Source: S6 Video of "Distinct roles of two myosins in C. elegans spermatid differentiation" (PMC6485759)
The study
The authors dissect developing male germ cells (spermatocytes) from C. elegans males, keep them alive in an optimised culture medium, and film them to test what two actin-based motors, myosin II and myosin VI, do as the cells develop into spermatids.

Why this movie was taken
It is part of the test of myosin II. Two connected secondary spermatocytes come from an nmy-2(ne3409);him-5(e1490) male. NMY-2 is the heavy chain of non-muscle myosin II; ne3409 is a temperature-sensitive allele whose protein is nonfunctional at 25°C, the temperature used here. The him-5 mutation raises the proportion of males and is the control background. Single panel, transmitted-light DIC, with no fluorescent marker; grey levels show relief, not a particular molecule. One image about every 10 s for 54 min, focused on the middle of the cells, with focus adjusted as needed; played at 10 frames per second. The printed clock runs from 0 to about 54:17 (min:s). Scale bar 5 µm.

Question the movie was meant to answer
How do secondary spermatocytes change shape and divide, if at all, when NMY-2 is not functional?

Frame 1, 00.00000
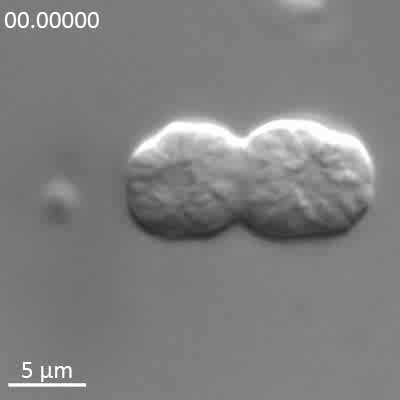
Two sister secondary spermatocytes lie side by side, the products of meiosis I, each about 7-8 µm across and still joined by a neck roughly 5 µm wide. In normal C. elegans males, each secondary spermatocyte goes through meiosis II and yields two haploid spermatids. The division is unusual because the cell also sorts its contents. Mitochondria and the fibrous body-membranous organelles, which carry major sperm protein, go into the spermatids, while actin, microtubules, ribosomes and other unneeded material are left in a central residual body from which the spermatids bud and detach. Non-muscle myosin II normally powers contractile furrows elsewhere, so disabling NMY-2 asks which of these shape changes depend on it: furrowing, budding or final separation.

At present neither cell shows a meiosis II furrow or a spermatid bud. Short, rod-like organelles, probably mitochondria and fibrous body-membranous organelles, fill the periphery and seem to radiate around a smoother centre, where a spindle probably excludes them, although DIC does not identify either. The cytoplasm looks continuous through the neck. The neck probably marks the meiosis I division plane, so some constriction is present, but one frame cannot show whether it is ingressing, stalled or regressing.

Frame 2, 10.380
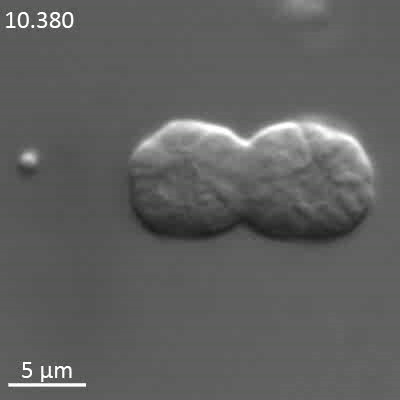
The sister cells have had only about 10 seconds, and their connection has not changed: the neck stays close to 5 µm wide and the cytoplasm still looks continuous across it. That is too short to say whether the meiosis I furrow is still ingressing, stalled or regressing. *C. elegans* secondary spermatocytes normally stay joined after meiosis I, so a connection alone is not a defect. In a control pair filmed the same way the link is a much narrower stalk, so the width here is the more telling feature, although other pairs lacking NMY-2 vary from a narrow junction to one even wider than this.

Neither cell has budded a spermatid or clearly furrowed for meiosis II. The cell on the right shows a curved crease running inward from its surface, which could be a shallow cortical fold or an organelle boundary in focus. Rod-like organelles remain around a smoother centre in that cell, so sorting into spermatids is not evident. DIC cannot show whether the chromosomes have advanced.

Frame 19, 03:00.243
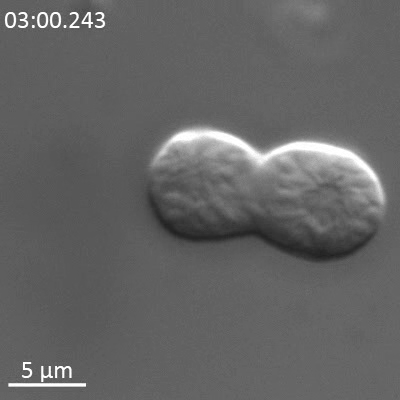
The two sister cells stay broadly connected and round up, with no sign yet of a meiosis II furrow or budding. The neck is still about 5 µm wide, any narrowing being too small to separate from the pair's tilting and refocusing. Three minutes without clear closure suggest, but do not prove, that ingression is slow or arrested.

The fold in the right-hand cell fades within the first two minutes and its surface smooths, so it was not a lasting furrow. Rod-like organelles in that cell now radiate more distinctly around a smooth centre, probably arranged by microtubules around the spindle or chromosomes, though sharper focus may contribute. A band with few rods spans the neck, perhaps a remnant of the meiosis I midzone. Losing NMY-2 has therefore not abolished internal organization, but whether the cells can divide remains open.

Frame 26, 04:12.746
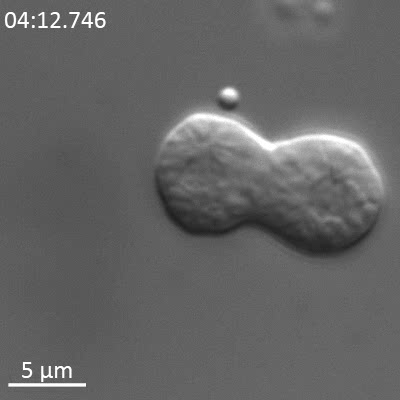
The sister cells change shape around their connection without closing it. The notch on one side of the neck opens into a shallower angle, mostly by 3:43, while the opposite side becomes more deeply indented by 4:13. The neck stays near 5 µm, so this is not net constriction. It could reflect uneven cortical tension or relaxation of the old meiosis I furrow, but the pair also tilts, which could shift the outline in a single focal plane.

The left cell now also shows rod-like organelles arranged around a smoother centre, as its sister did earlier, so both probably have spindle-associated microtubule arrays, although focus contributes. Rods now extend into the neck and its rod-poor band is less distinct, which weakens my suggestion of a midzone remnant there.

Neither cell has a meiosis II furrow or a spermatid bud. The 1.3 µm sphere that appears beside the left cell only at the end is probably a drifting particle, since no bud preceded it.

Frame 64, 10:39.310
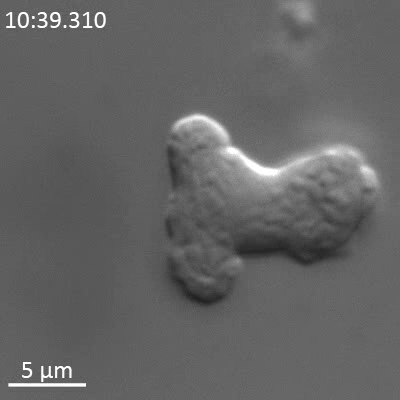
The left cell stretches across the pair's axis and pushes out a lobe at each end, growing from about 8 to 12 µm long. The stretch is gradual until about 7:20, then faster: the upper end narrows into a knob by 8:23, and the lower lobe enlarges mostly after 9:39. This probably accompanies anaphase II, with microtubules driving elongation, though DIC shows no spindle. The constrictions form at the lobe bases, while the middle stays broad with no clear equatorial furrow. That differs from a control pair filmed the same way, in which both cells pinch deeply at their equators before any residual body forms. The lobes contain granular organelles, unlike simple clear blebs, so they may be early spermatid buds or cytoplasm squeezed through weak polar cortex.

The right cell shows only bumps of roughly 1 µm opposite the neck, from about 7:30. A faint blurred body above it by about 10:30 may be a bud rising out of the focal plane, so it may not lag as much as it seems. Organelles thin near the neck, suggesting sorting away from a prospective residual body. The neck remains about 5 µm wide, so elongation proceeds without functional NMY-2 while an equatorial furrow does not form.

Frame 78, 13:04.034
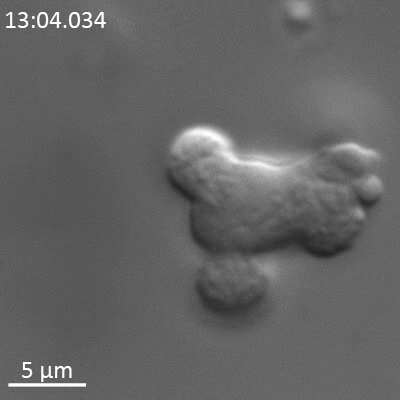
The left cell now sorts its contents as it buds. Both end lobes keep their granular organelles and round up to about 4-4.5 µm, while the middle clears and bulges smoothly between them from about 12:14. This supports spermatid buds over cytoplasm squeezed through weak cortex. The lower bud's base sharpens most between 11:54 and 12:44, leaving a distinct boundary, but the bud drifts out of focus, so I cannot tell whether it has detached. The upper bud gains a cleft on its outer flank and stays broadly attached.

The right cell is budding too, partly out of the focal plane. The blurred body above it persists and gains a dark lower edge by 13:04, as an out-of-focus sphere would, so it is probably one bud. The bumps at that cell's outer end enlarge into distinct protrusions by 11:54, ending as a smooth knob of about 1.7 µm between two larger granular lobes. At least one lobe may be a second bud, and the knob a bleb.

The neck stays about 5 µm wide, and its cleared cytoplasm merges with the left cell's middle, probably into one shared residual body. Sorting and bud-neck narrowing thus proceed without functional NMY-2, perhaps through microtubules, residual activity or the other motor under study, myosin VI, which is reported to constrict the spermatid-residual body boundary [PMC8021524].

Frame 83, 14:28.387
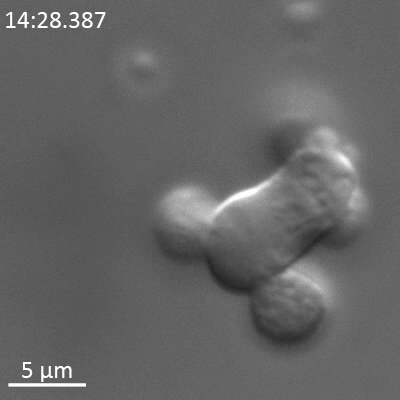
The left cell's two buds now look like rounded spermatids on a cleared residual body, but much of this may be a new view. From 13:04 to 13:44 the cells barely change shape. The clock then skips 44 seconds, and the pair reappears rotated and refocused, so the speed of what follows is unknown. The upper bud's base seems to narrow from about 4 to 2.5 µm, and granules near it no longer extend into the middle, consistent with further sorting, although this bud is out of focus. The lower bud is a granular sphere nearly 5 µm across, with a sharp boundary. It moved with the pair, so it is still tethered or stuck, not free.

The right cell's core remains granular, so its clearing lags, but large blurred bodies beside it, one above and one at its outer flank, are probably its own two buds at other depths. Small knobs remain at its tip. The old connection stays about 5 µm wide, but its waist has almost disappeared, favouring one shared residual body. Without functional NMY-2, bud bases can probably narrow in both cells.

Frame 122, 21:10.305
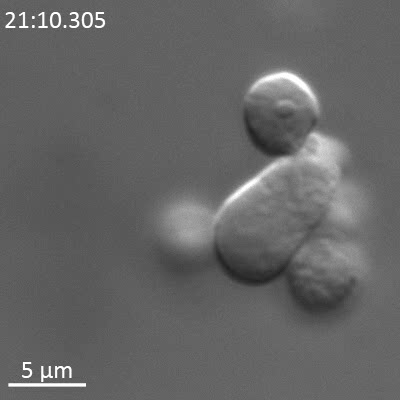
The two sister cells now share one residual body, with what look like four spermatids around it. At this depth their old waist can no longer be seen, leaving a smooth ovoid about 9-10 µm long. Sharing is not itself a defect: in a control pair, two residual bodies joined by a stalk also merge into one, by about 36 minutes. What is unusual here is that no meiosis II furrow came first. The right cell's upper spermatid did not form in this interval. Its blurred outline was already there at 14:28, and refocusing from about 17:10 brings it up as a sphere nearly 5 µm wide. The compact central bump inside it, clear by 21:10, is probably its condensed haploid nucleus. It meets the residual body only at a narrow contact.

The coarse granules in the right cell's core give way to finer, more even texture, suggesting late sorting or mixing across the open connection, though focus contributes. Small knobs at that end persist, so they are neither spermatids nor quick transient blebs.

No spermatid visibly drifts free. Without functional NMY-2, budding and sorting proceed; final spermatid release remains unshown.

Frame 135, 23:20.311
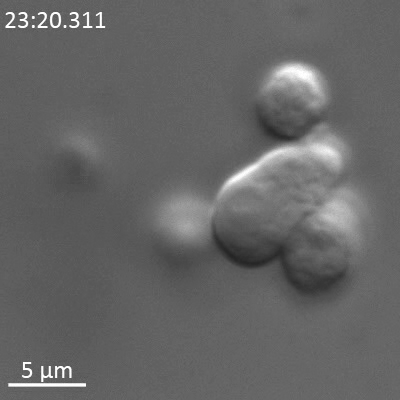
The spermatids are held around the shared residual body, with no clear release in these two minutes. The upper and lower spermatids shift by roughly 1 µm or a little more, in broadly the same direction as the residual body, and the out-of-focus one beside it keeps its place. All probably remain tethered or stuck to it. The upper spermatid stays round, about 4.5 µm across. A thin gap appears between it and the residual body only once the focal plane changes near 23:00, as its nuclear bump fades, so neither is evidence of detachment or nuclear change. A small knob of roughly 0.5-1 µm persists beside that contact until then and could be residual-body membrane or part of a tether.

The residual body stays about 10 µm long and undivided. Its upper margin becomes slightly concave, but a dent this shallow is not renewed furrowing. Coarser texture remains at the former right cell's end, suggesting that sorting or mixing there is incomplete.

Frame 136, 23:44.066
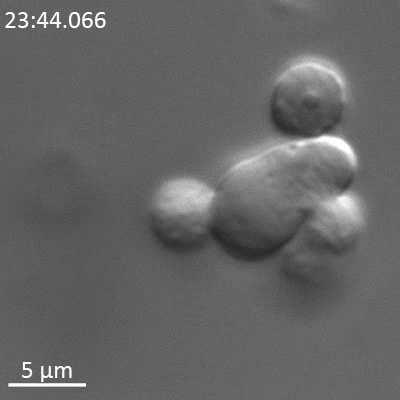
The four spermatids remain gathered around one undivided residual body, and most of what is new over these 24 seconds comes from a focal change. The upper spermatid, about 4.7 µm across, again shows its compact central spot, probably the condensed haploid nucleus. It meets the residual body closely, so the earlier gap was optical. The spermatid beside the former left cell sharpens into a sphere about 4 µm wide with only a narrow, slightly pointed contact, perhaps a remaining tether or simple adhesion. At the opposite side, two overlapping spermatids can now be told apart, which strengthens the count of four.

The residual body is still about 10 µm long, and its former right-cell end appears as a smooth, rounded lobe. The small knob beside the upper contact cannot be seen at this depth. Four buds have therefore rounded up without functional NMY-2 around cytoplasm the sisters share; release is still not shown.

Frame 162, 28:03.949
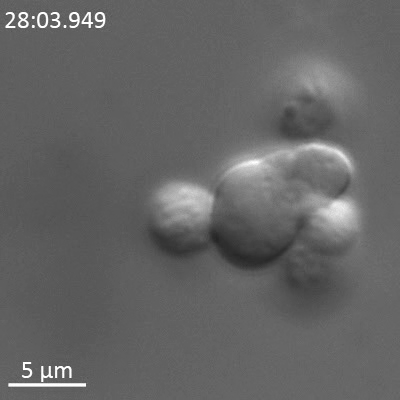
The shared residual body shows two rounded lobes at this depth but does not divide. The former left-cell part looks more spherical, about 6-7 µm across, and from about 25:50 a shallow notch sets it off from the smaller lobe at the former right-cell end, which is about 4 µm wide. The cytoplasm joining them still spans roughly 4.5 µm, and the notch stops deepening after about 26:30, so this is not productive furrowing. Both lobes could already be made out at 23:44, and the upper spermatid slips steadily out of focus over these minutes, so a slow change of depth or tilt probably accounts for much of the sharper notch. Uneven cortical tension around the old meiosis I connection could add to it.

The same slow shift explains the upper spermatid's apparent separation, which therefore does not show release. The spermatid beside the former left cell now meets the residual body along a broad, flattened face, which weakens my suggestion of a narrow tether and leaves adhesion or a wider connection possible. The two lower spermatids keep their places. All four spermatids remain clustered, with no release shown.

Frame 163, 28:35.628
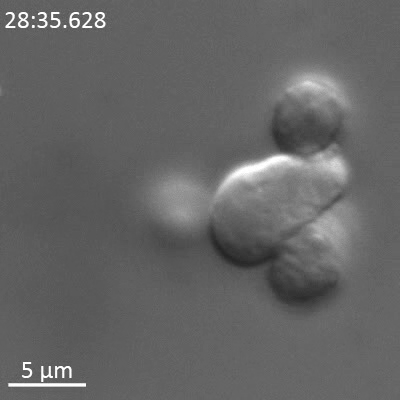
The cluster stays together, and these 32 seconds mainly show it at another depth. The upper spermatid sharpens into a sphere about 4.6 µm across while the one beside the former left cell blurs in place, so neither has been released or remade. The upper spermatid again meets the residual body closely, with a small protrusion beside the contact that could be residual-body membrane or a tether. The two lower spermatids remain against the opposite side.

At this depth the residual body is one continuous ovoid, about 10 µm long and over 5 µm wide, with only a faint undulation along its upper margin and a nearly straight face toward the lower spermatids. A two-lobed outline at one level and a smooth one at another mean a lumpy body, not progress toward division. The former sister cells' cytoplasm appears continuous. Control residual bodies merge as well, so this continuity is not by itself an effect of losing NMY-2.

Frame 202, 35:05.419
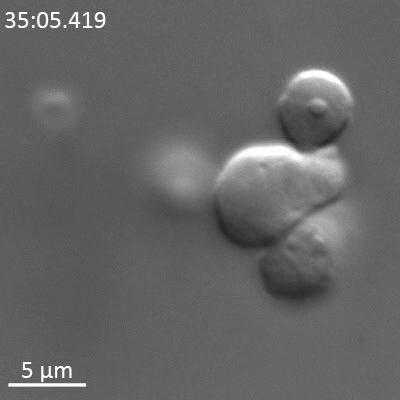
The four spermatids remain gathered around the residual body more than six minutes later, and none is visibly released. The blurred ring, about 3 µm across, that appears well away from the cluster only at 35:05 is probably a drifting particle or cell, since all four spermatids can still be accounted for.

The residual body looks pear-shaped at this level. Its former left-cell part rounds to about 6.5 µm, while a shallow notch forms beside the smaller lobe under the upper spermatid, mostly between about 30:45 and 32:55. Cytoplasm still spans roughly 4 µm between the lobes. A similar notch seen near 28:00 faded with a change of depth, so this is weak evidence for constriction. Cortical tension and tilting could both contribute.

The upper spermatid's condensed nucleus sharpens by 31:55 as the focal plane passes through it. Its outline turns briefly angular, then rounds again, probably from slight deformation or tilt. The residual body is now smooth apart from a few fine granules, so most sorting looks finished, but DIC cannot identify what remains. In another pair lacking NMY-2 with stained mitochondria, some mitochondria stay in the residual body, so sorting may be incomplete here too.

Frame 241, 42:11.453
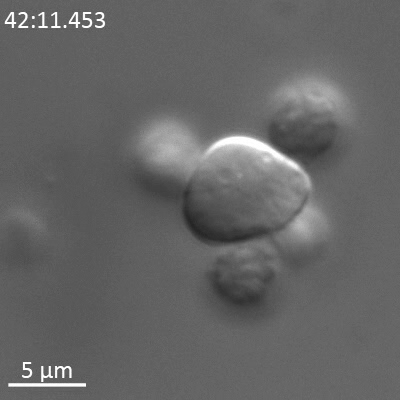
The residual body keeps its overall shape without dividing, and the loss of its notch is mainly a matter of depth. The notch beside its smaller lobe persists to 38:15. The clock then skips 46 s, and by 39:01 the outline is sharp at a new focus and nearly smooth. With the upper spermatid's compact nucleus back in focus near 40:20-41:10, a shallow concavity remains beneath that spermatid, and by 42:11 another focal change leaves an egg-shaped outline. Some slow rounding under surface tension may add to this, but nothing here shows a furrow forming or regressing.

In the last minute the cluster turns by roughly 15-20°. All four spermatids swing the same way around the residual body, and the upper one's centre stays about 6 µm from the residual body's. That coordinated turn means they remain tethered or adherent. The lower two are now easier to tell apart, and the nearer one lies slightly farther out, but blur and tilt prevent reading this as release. Without functional NMY-2, the four spermatids still surround one residual body.

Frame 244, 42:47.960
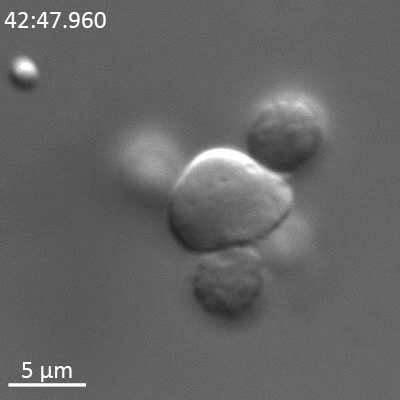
The four spermatids stay held around one undivided residual body, and the whole cluster drifts together. Each spermatid shifts by about 1-1.5 µm in roughly the same direction as the residual body, so they remain tethered or adherent.

The shallow notch under the upper spermatid returns only between 42:31 and 42:48, as the focal plane moves: the upper and lower spermatids sharpen into granular spheres about 4.5 µm across while the two flanking ones blur. The residual body is probably egg-shaped at one level and indented where the upper spermatid sits against it.

A small protrusion reappears at that contact, as at 28:35, so it is probably a lasting bit of residual-body membrane or a tether. The lower spermatid again lies close against the residual body, so its apparent outward position was also optical. No spermatid is visibly released.

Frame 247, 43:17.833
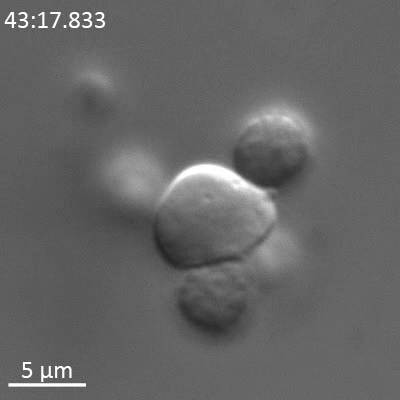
The residual body and its four spermatids remain one unit, with no release. The cluster drifts about 1.5 µm in 30 s, and every spermatid moves with the residual body while keeping its place around it. A nearby free particle (assuming it is the same one) makes an informative contrast, because it jumps several micrometres between successive images and passes in and out of focus. A detached spermatid is larger and would wander less, but should probably still shift relative to its neighbours unless stuck down, so tethering or adhesion remains the best reading.

Focus holds nearly steady here, so the residual body's shape can be compared directly. It stays about 8 µm long at this level, and the shallow dent under the upper spermatid neither deepens nor relaxes, which argues against active constriction over this interval. The small protrusion at that contact also persists, fitting leftover membrane or a tether. Budding has finished, and what remains to be seen is release.

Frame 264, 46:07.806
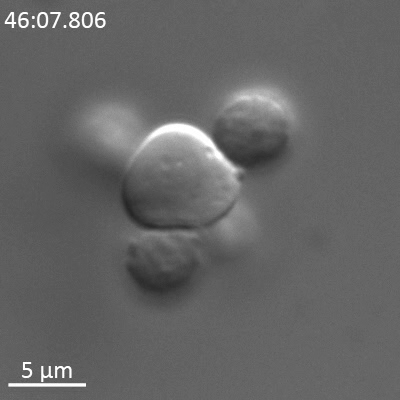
The residual body and its four spermatids turn together as one unit, still without release. Most of the turn, roughly 10-15°, comes before about 44:40. All four spermatids swing the same way around the residual body while it drifts about 3.5 µm, and the upper one's centre stays about 5.5 µm from the residual body's. Free or loosely stuck spermatids should have shifted independently, so tethering or firm adhesion remains likely.

The residual body becomes slightly rounder, more like a blunt dome. The dent beneath the upper spermatid flattens to a nearly straight flank, mostly by 44:38, while the small protrusion beside it stays and stands out more clearly. Passive rounding under surface tension could do this, as could tilting during the turn. Either way, the dent is not a progressing furrow.

Small granules inside the residual body, one then two distinguishable, are probably leftover organelles or vesicles coming into focus. Mitochondria are one possibility, since some stay behind in another pair lacking NMY-2.

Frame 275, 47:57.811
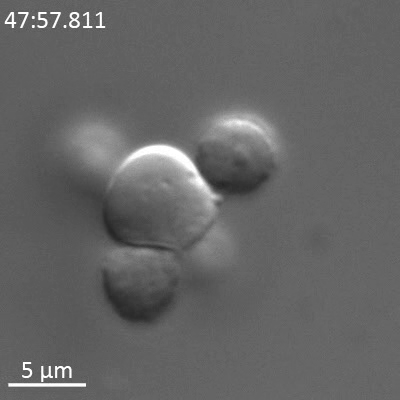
The four spermatids and the undivided residual body still behave as one unit, now rocking together. The cluster turns by roughly 10-15° up to about 47:37, then mostly swings back by 47:58 while drifting nearly 2 µm. All four spermatids keep their places around the residual body, so attachment or firm adhesion survives a change in direction.

The residual body's underside changes from nearly flat to a slightly concave face about 4 µm long, ending in a corner beside the lower spermatid. The corner appears by 46:57 and remains after the cluster swings back, so in-plane rotation alone does not explain it. The lower spermatid's upper side lies flat along that face, probably from close adhesion or a broad remaining connection, although refocusing and tilt also sharpen this boundary. It is not a furrow through the shared cytoplasm.

The small protrusion near the upper spermatid persists and looks more pointed, but DIC cannot show whether it is a tether. That spermatid's compact nucleus returns to focus. No spermatid is released.

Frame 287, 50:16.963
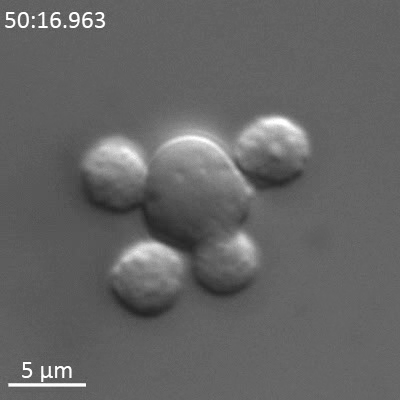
The four spermatids now lie around one undivided residual body with all of them near focus together, giving the clearest confirmation yet of the four-bud count. Each is a granular sphere about 4-4.7 µm across, against a smooth residual body about 7 µm wide, so most of the visible granular material has been sorted, though a few fine granules stay in the residual body. The clock skips about 29 s before this view, which mainly reflects refocusing and probably tilting.

The lower spermatid loosens from its seat. Its flat contact becomes rounded between 48:37 and 48:57, as the focal plane passes through its compact nucleus and a thin gap shows beside it, weakening my suggestion of a broad connection there. Its centre lies roughly 1 µm farther from the residual body's at the end, and it touches narrowly at most, but it has not drifted away. The spermatids also shift around the residual body by different amounts: the left and lower two swing roughly 20-30°, not all the same way, while the upper one changes little. Tilt may explain this, but the earlier "one unit" need not be rigid, and flexible tethers or sliding adhesion are possible. Without functional NMY-2, four buds form, while clear release remains unseen.

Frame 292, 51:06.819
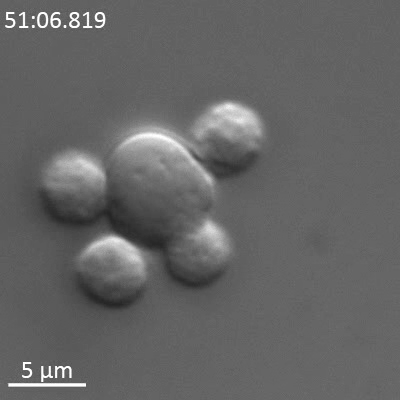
The lower spermatid now moves partly on its own, the best sign so far that it is free of, or only loosely tied to, the residual body. As the cluster drifts about 2.5 µm, the other three swing the same way around the residual body by about 10°, but the lower one shifts back and forth by roughly 0.5-0.8 µm between successive images and ends near its starting bearing. Brownian motion on a flexible tether or weak adhesion would explain this. It does not escape, its centre staying about 6-6.5 µm from the residual body's, so release remains unproven.

The upper spermatid's nuclear spot gives way to irregular ridges from 50:37, probably because it rolls or tilts. From 50:47 its side facing the residual body shows a faint point across a thin gap, perhaps a narrow tether, though depth could produce this.

The residual body stays about 7 µm wide, with its small granules still inside. Loosening of this spermatid without functional NMY-2 suggests that another activity weakens the last connection.

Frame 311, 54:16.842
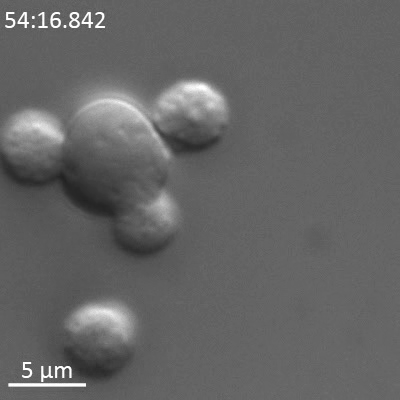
The lower spermatid is released: it leaves the shared residual body, the first clear detachment in this movie. By 51:36 a gap has opened and its centre moves from about 6 to 8 µm from the residual body's. It hovers at roughly 7.5-9 µm until 53:46, then moves out to nearly 12 µm in 30 s, while the residual body drifts the other way. A free sphere this size could diffuse that far, and no pseudopod suggests crawling. Membrane scission probably came earlier, with adhesion or a fine tether holding the spermatid until now.

The other three spermatids stay beside the residual body and turn with it by about 5-10°, so they remain tethered or adherent. The residual body still has no furrow. In this pair, without functional NMY-2, four spermatids bud, much of the sorting proceeds and at least one spermatid separates, all around one residual body and without a meiosis II furrow. Final separation can therefore occur without this myosin II, barring residual activity. Myosin VI is the likely motor, since it is reported to constrict the boundary between spermatid and residual body [PMC8021524].

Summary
Male meiosis II combines division with sorting: spermatids keep their organelles and bud from a residual body that collects discarded cytoplasm. At 0:00, two sister secondary spermatocytes lacking functional NMY-2 are joined by a neck about 5 µm wide, which never closes. Rod-like organelles radiate around smoother centres by 4:13, probably organised by microtubules. The left cell elongates from about 8 to 12 µm by 10:39, probably during anaphase II, and pushes out a lobe at each end without a clear equatorial furrow. By 13:04 the lobes are granular buds and the middle has cleared. The right cell buds at nearly the same time, but partly out of the focal plane, and its core clears later. By 21:10 the sisters' cytoplasm forms one residual body surrounded by apparently four spermatids, a count best confirmed at 50:17. Dents in this body come and go with focus and tilt. One spermatid loosens from about 48:57, separates by 51:36 and lies nearly 12 µm away at 54:17; three stay beside the body.

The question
Without functional NMY-2, this pair elongates and buds directly from the cell ends, but never forms an equatorial meiosis II furrow. In a companion control pair, both cells pinch deeply at their equators by 8-10 minutes, and the residual body then grows between the two halves; fluorescent NMY-2 gathers at that furrow and spreads over the growing body. Here the undivided middle becomes the residual body while constriction appears only at the bud bases (10:39, 13:04). NMY-2 is therefore probably needed for the transient furrow, but not for budding, residual body formation or final separation (54:17). The single shared residual body is not the defect, because control residual bodies also merge into one, by about 36 minutes. Sorting looks largely successful in DIC, but some mitochondria stay in the residual body in another mutant pair, so it is probably incomplete. Myosin VI is the likely driver of bud constriction: it is reported to form a constricting ring there [PMC8021524], it lies at bud bases in a companion mutant pair, and buds fail in a pair lacking both motors although chromosomes separate. This movie is one pair, residual NMY-2 activity is not excluded, and DIC cannot show membrane scission or chromosome segregation.

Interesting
1. The spermatids reach similar sizes, about 4-4.7 µm, although no equatorial furrow precedes them. Bud size may be set by the organelles and nucleus each pole captures, rather than by furrow position. The sizes are well supported, the mechanism speculative. Test: label mitochondria and major sperm protein, then measure bud volumes after perturbing microtubules or myosin VI.

2. One spermatid leaves about 40 minutes after its bud base sharpened, while three remain. This need not be a delay, because control spermatids also stay beside their residual body until roughly 43-53 minutes. Scission may come early, with adhesion or fine tethers delaying dispersal. Test: image a membrane marker, photobleach cytoplasmic GFP in one bud to test continuity, and compare gentle flow in mutant and control.

3. Small knobs appear at the right cell's outer end from about 7:30, and a small protrusion recurs near the upper spermatid's contact from about 19:30. They could be blebs from weak cortex, leftover membrane or a tether. I have low confidence that they are related. Test: film membrane and actin markers in three dimensions, and count knobs in controls.

